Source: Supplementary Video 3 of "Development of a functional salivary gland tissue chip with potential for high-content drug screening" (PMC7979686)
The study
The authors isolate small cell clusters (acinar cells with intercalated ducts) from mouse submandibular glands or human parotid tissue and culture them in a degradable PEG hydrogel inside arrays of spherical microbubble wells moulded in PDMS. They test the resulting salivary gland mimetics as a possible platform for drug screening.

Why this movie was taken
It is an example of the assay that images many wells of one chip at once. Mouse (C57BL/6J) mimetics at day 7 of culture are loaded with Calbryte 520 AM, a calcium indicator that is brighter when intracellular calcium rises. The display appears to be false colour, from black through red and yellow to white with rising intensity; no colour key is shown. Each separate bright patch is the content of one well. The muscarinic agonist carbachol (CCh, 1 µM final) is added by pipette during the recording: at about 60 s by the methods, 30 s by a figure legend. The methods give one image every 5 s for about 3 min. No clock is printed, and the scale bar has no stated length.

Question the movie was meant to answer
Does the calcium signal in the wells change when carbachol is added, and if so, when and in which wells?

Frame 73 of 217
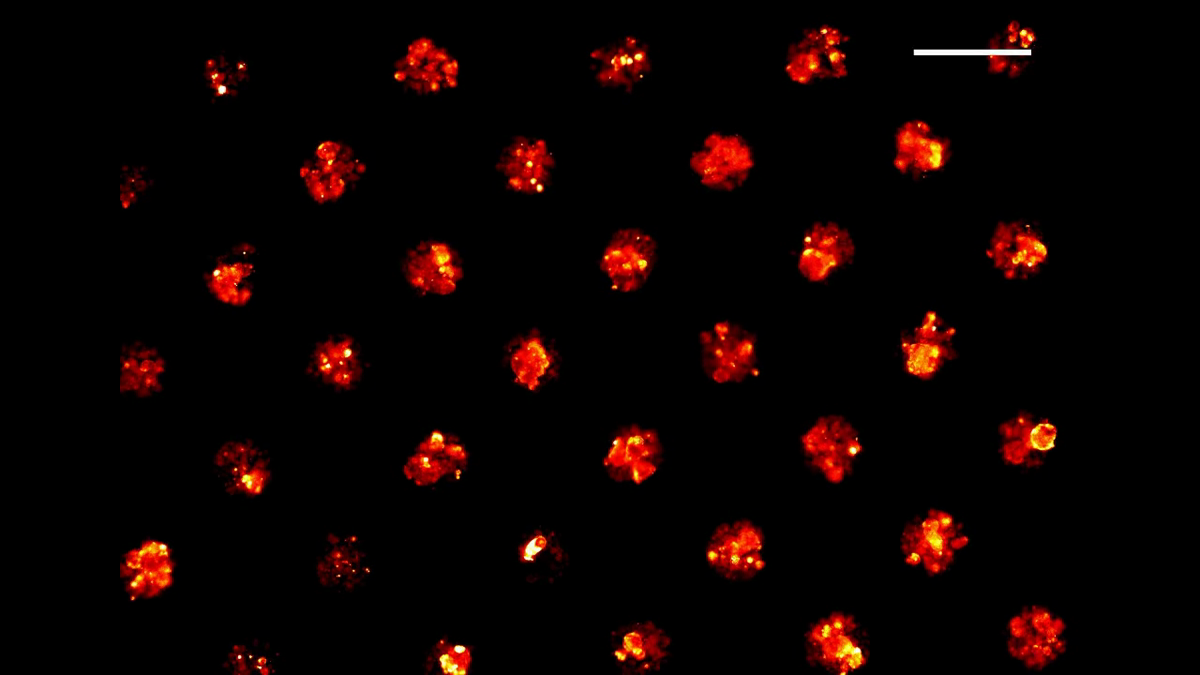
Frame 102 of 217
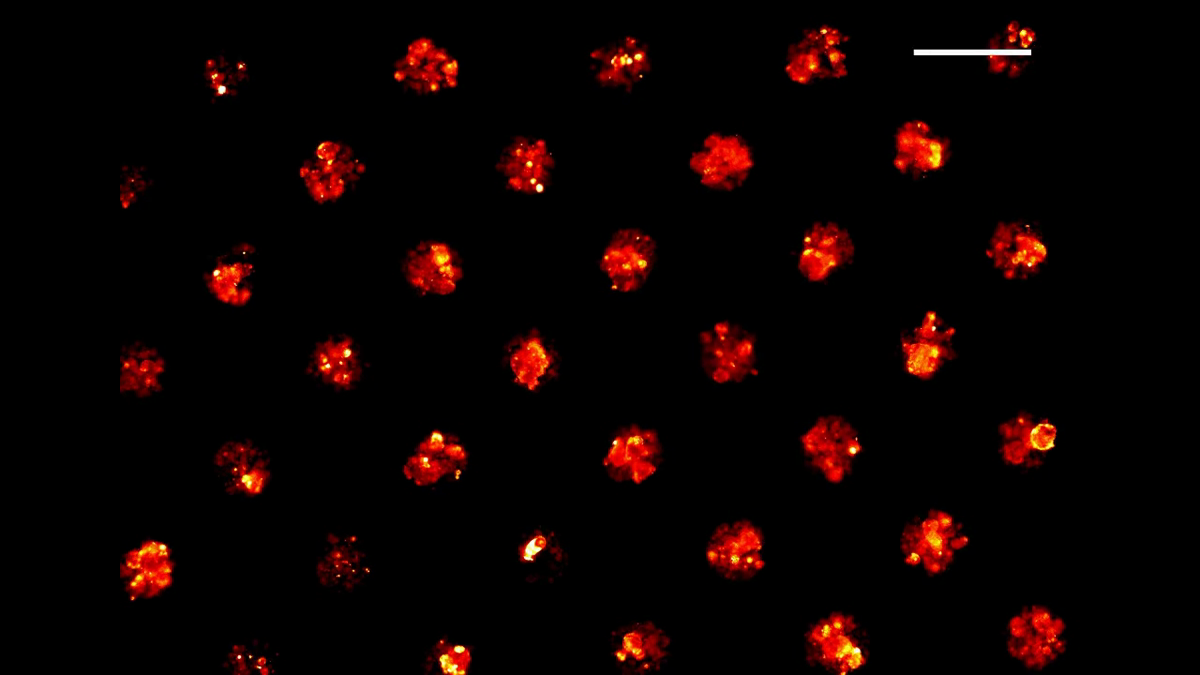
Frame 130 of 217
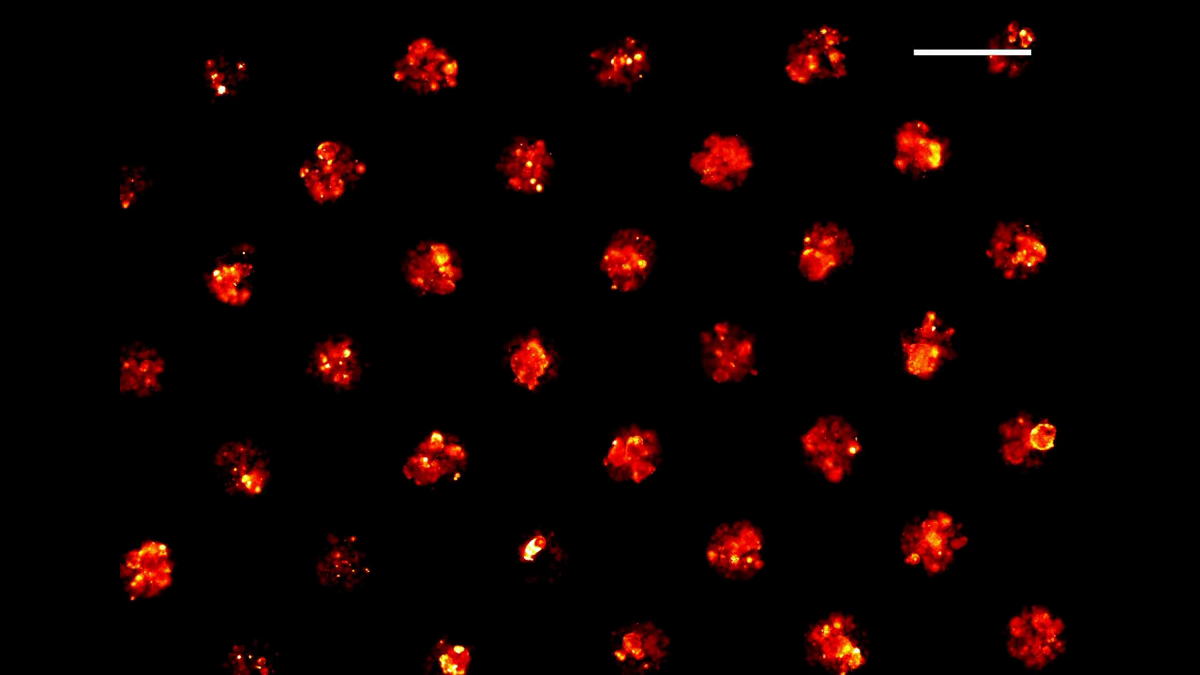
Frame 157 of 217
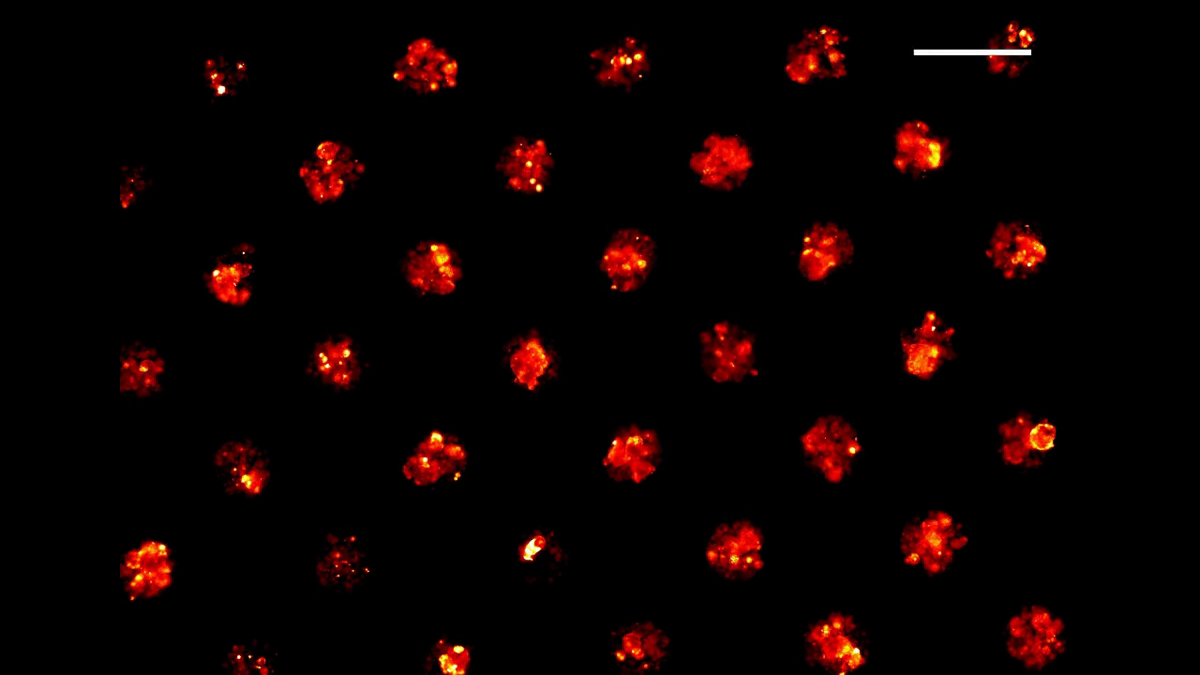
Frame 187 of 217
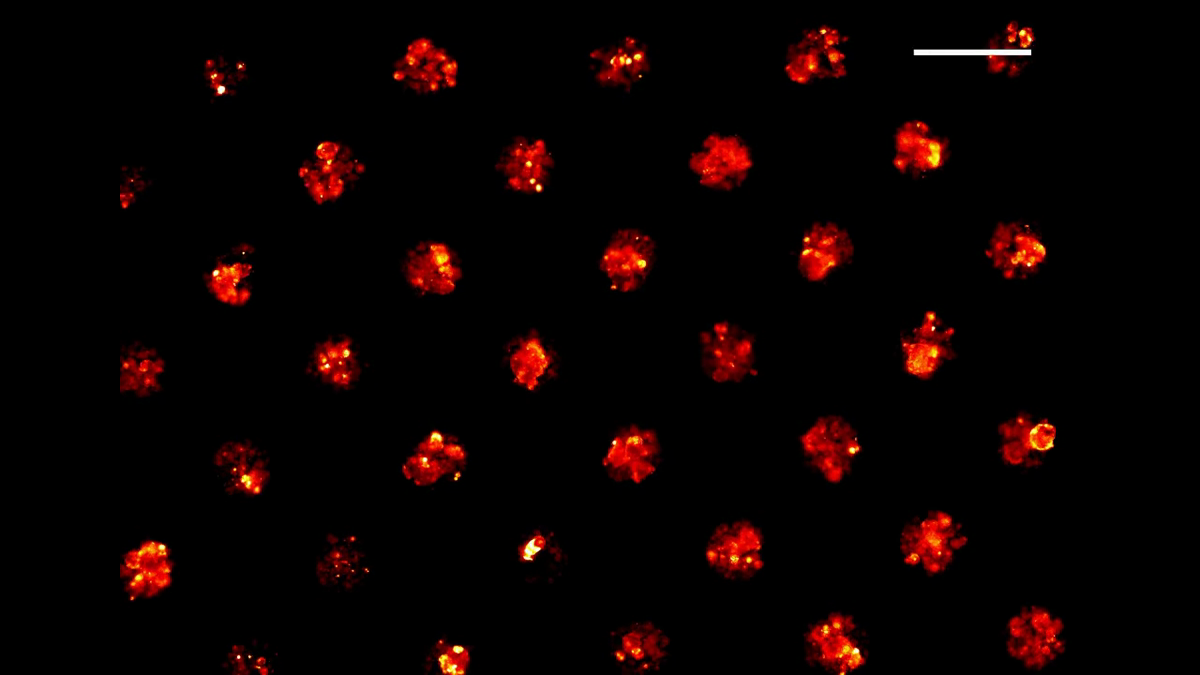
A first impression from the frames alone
Long-lasting, asynchronous, repeated single-cell calcium transients that a whole-well average hides. Seen: after the shared peak, about seven or eight cells or small groups rise per new image until the end, against fewer than one before the response. At least 36 places fire three or more times. The protruding cell fires five times, about 33 to 45 frames apart, while the array mean only drifts down. Known: salivary acinar cells can oscillate under muscarinic drive through cycles of IP3-receptor release and SERCA refilling. Inference: after a week in hydrogel the cells still refill stores and sustain receptor signalling without visible run-down, and a screen that scores only mean peak per well would miss this. The baseline is short and there is no vehicle well, so carbachol as the driver is likely but not proven.

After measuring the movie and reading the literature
Gland cells keep flickering after the shared flash
After carbachol is added, cell-sized spots in about half of the wells keep flashing, each on its own schedule, to the end of the movie; the flashes are real, but the cause is untested here and similar oscillations are already plotted in the paper and described for the same chips in a 2022 follow-up.

The tests that would fix the cause cannot be run on this movie: no vehicle well, no atropine, no dose series, no cell marker, and a baseline of about 8 images. What follows is a firm observation with an inferred cause.

Salivary acinar cells answer muscarinic drive with a calcium rise and often with oscillation. The reader claimed that this second phase shows in single cells, out of step, and is lost in averages. The file holds about 61 different images. In 217 candidate places, cell-sized peaks occur at 0.5 per image before the response and 8.1 to 8.8 afterwards. In 182 places chosen only for brightness, equal windows hold 1 event before and 6 to 15 after, so few places fire in any one window. Three or more late peaks occur in 26 of 217 places at a strict threshold, in 18 of 35 wells; 53 at a looser one. 'Most wells' should read 'about half'.

The protruding cell visibly lights up and fades, peaking at frames 38, 84, 130, 165 and 197. Repeaters in different wells are uncorrelated. Selected repeaters vary by 11.8%, well means by 0.6%, the array mean by at most 0.21%.

Some measurements went the other way. Isolated downward events are rare (1 against 138 upward), but in the brightness-chosen places downward peaks are 23 against 52, partly troughs between events. In 43 of 182 places late roughness did not rise. Late amplitudes are about 0.4 of the first response, so 'no run-down' holds only for number. Events last 1 to 2 images, so intervals may be aliased. Human Video 5 has no place with three peaks among 138; in mouse Video 2 one place of eight shown repeats.

Carbachol is the likely driver. A top-right well darkens for one image before the response, and wells further away respond later (rho 0.68); reading this as pipette and drug spread is inference. Activity started by the addition itself remains possible. Store refilling is textbook knowledge, untested here.

The paper scores wells by baseline against agonist signal and does not discuss oscillation in the passages found, but Fig. 4f and 4g plot repeated peaks at days 7 and 14. The nearest paper, PMC9222211, describes distinct regions and oscillation stronger in individual regions than in the average, on the same chips in another medium. What is left is a count from one chip in the original culture: real, mostly known, low novelty.

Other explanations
1. Activity started by the addition itself (flow, touch, ATP from disturbed cells). For: manual pipetting, no vehicle well, onset spreading from one corner. Against: events last to the end of the record; perfused Fura-2 traces also show repeated peaks. Untestable here. About 13%.

2. Spontaneous activity unrelated to the drug. For: short baseline; Fig. 4f and 4g stay active after washout. Against: 1 event before, 6 to 15 after in equal windows. About 7%.

3. Codec, drift, focus or display artefact. For: downward events are not rare in the brightness-chosen places (23 against 52 upward). Against: few isolated downward events (1 against 138), flat baselines, no correlation between wells, drift only 1.5 px. About 5%.

4. Undersampling makes faster oscillations look slow and irregular. For: width 1.5 images; isolated cells reported at about 0.2 Hz. Against: some cells show gaps of ten or more quiet images. It affects intervals, not existence; about 40% for at least some cells.

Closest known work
Nearest: PMC9222211 (passages opened; supplementary figures not available to me). Same group, same chips, Calbryte 520, 1 uM carbachol, 1 s sampling. Same: small distinct responding regions and an oscillatory pattern, 'accentuated in the traces from individual ROIs', in EGFR-inhibitor (M) medium. Different: base-medium tissue is described as giving a global response (the day is not clear from the passage), and no count of asynchronous events was found in what I read. Left as new: only a count of such places in day-7 tissue in the original culture.

PMC7979686 (source): Fig. 4f and 4g.
PMC6706108 (opened): C57BL/6 submandibular acini, carbachol peak then plateau usually carrying oscillations. Acute tissue, population signal.
PMC8352588 (opened): oscillations in isolated acinar cells at low agonist and, faster, in vivo; heterogeneous. Nerve stimulation, subcellular.
PMC10940492 (opened): carbachol-induced oscillating chloride current, mouse submandibular acinar cells.
PMC9165796 (opened): pancreas slices; synchronised within acini, not between. Different gland.
PMC9174290 (opened): salivary organoids, carbachol calcium rise blocked by atropine; flow cytometry, no oscillation in those passages.

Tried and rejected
Held frames as samples (rejected; about 61 images). Codec keyframes as event source (no correlation between wells). Trend in event number (none steady). Synchrony between wells (none); within a well (10 pairs, undecided). Video 2 colour values as a quantitative measure (steps too coarse). Video 5 as a negative control (human, sparse, fading, only about 34 images resolved; not a vehicle). My earlier 177 to 1 sign ratio (wrong; replaced by 138 to 1, with the weaker 52 to 23 result). My earlier claim that a mean score discards most single-cell signal (withdrawn; the authors' scoring was not rerun).

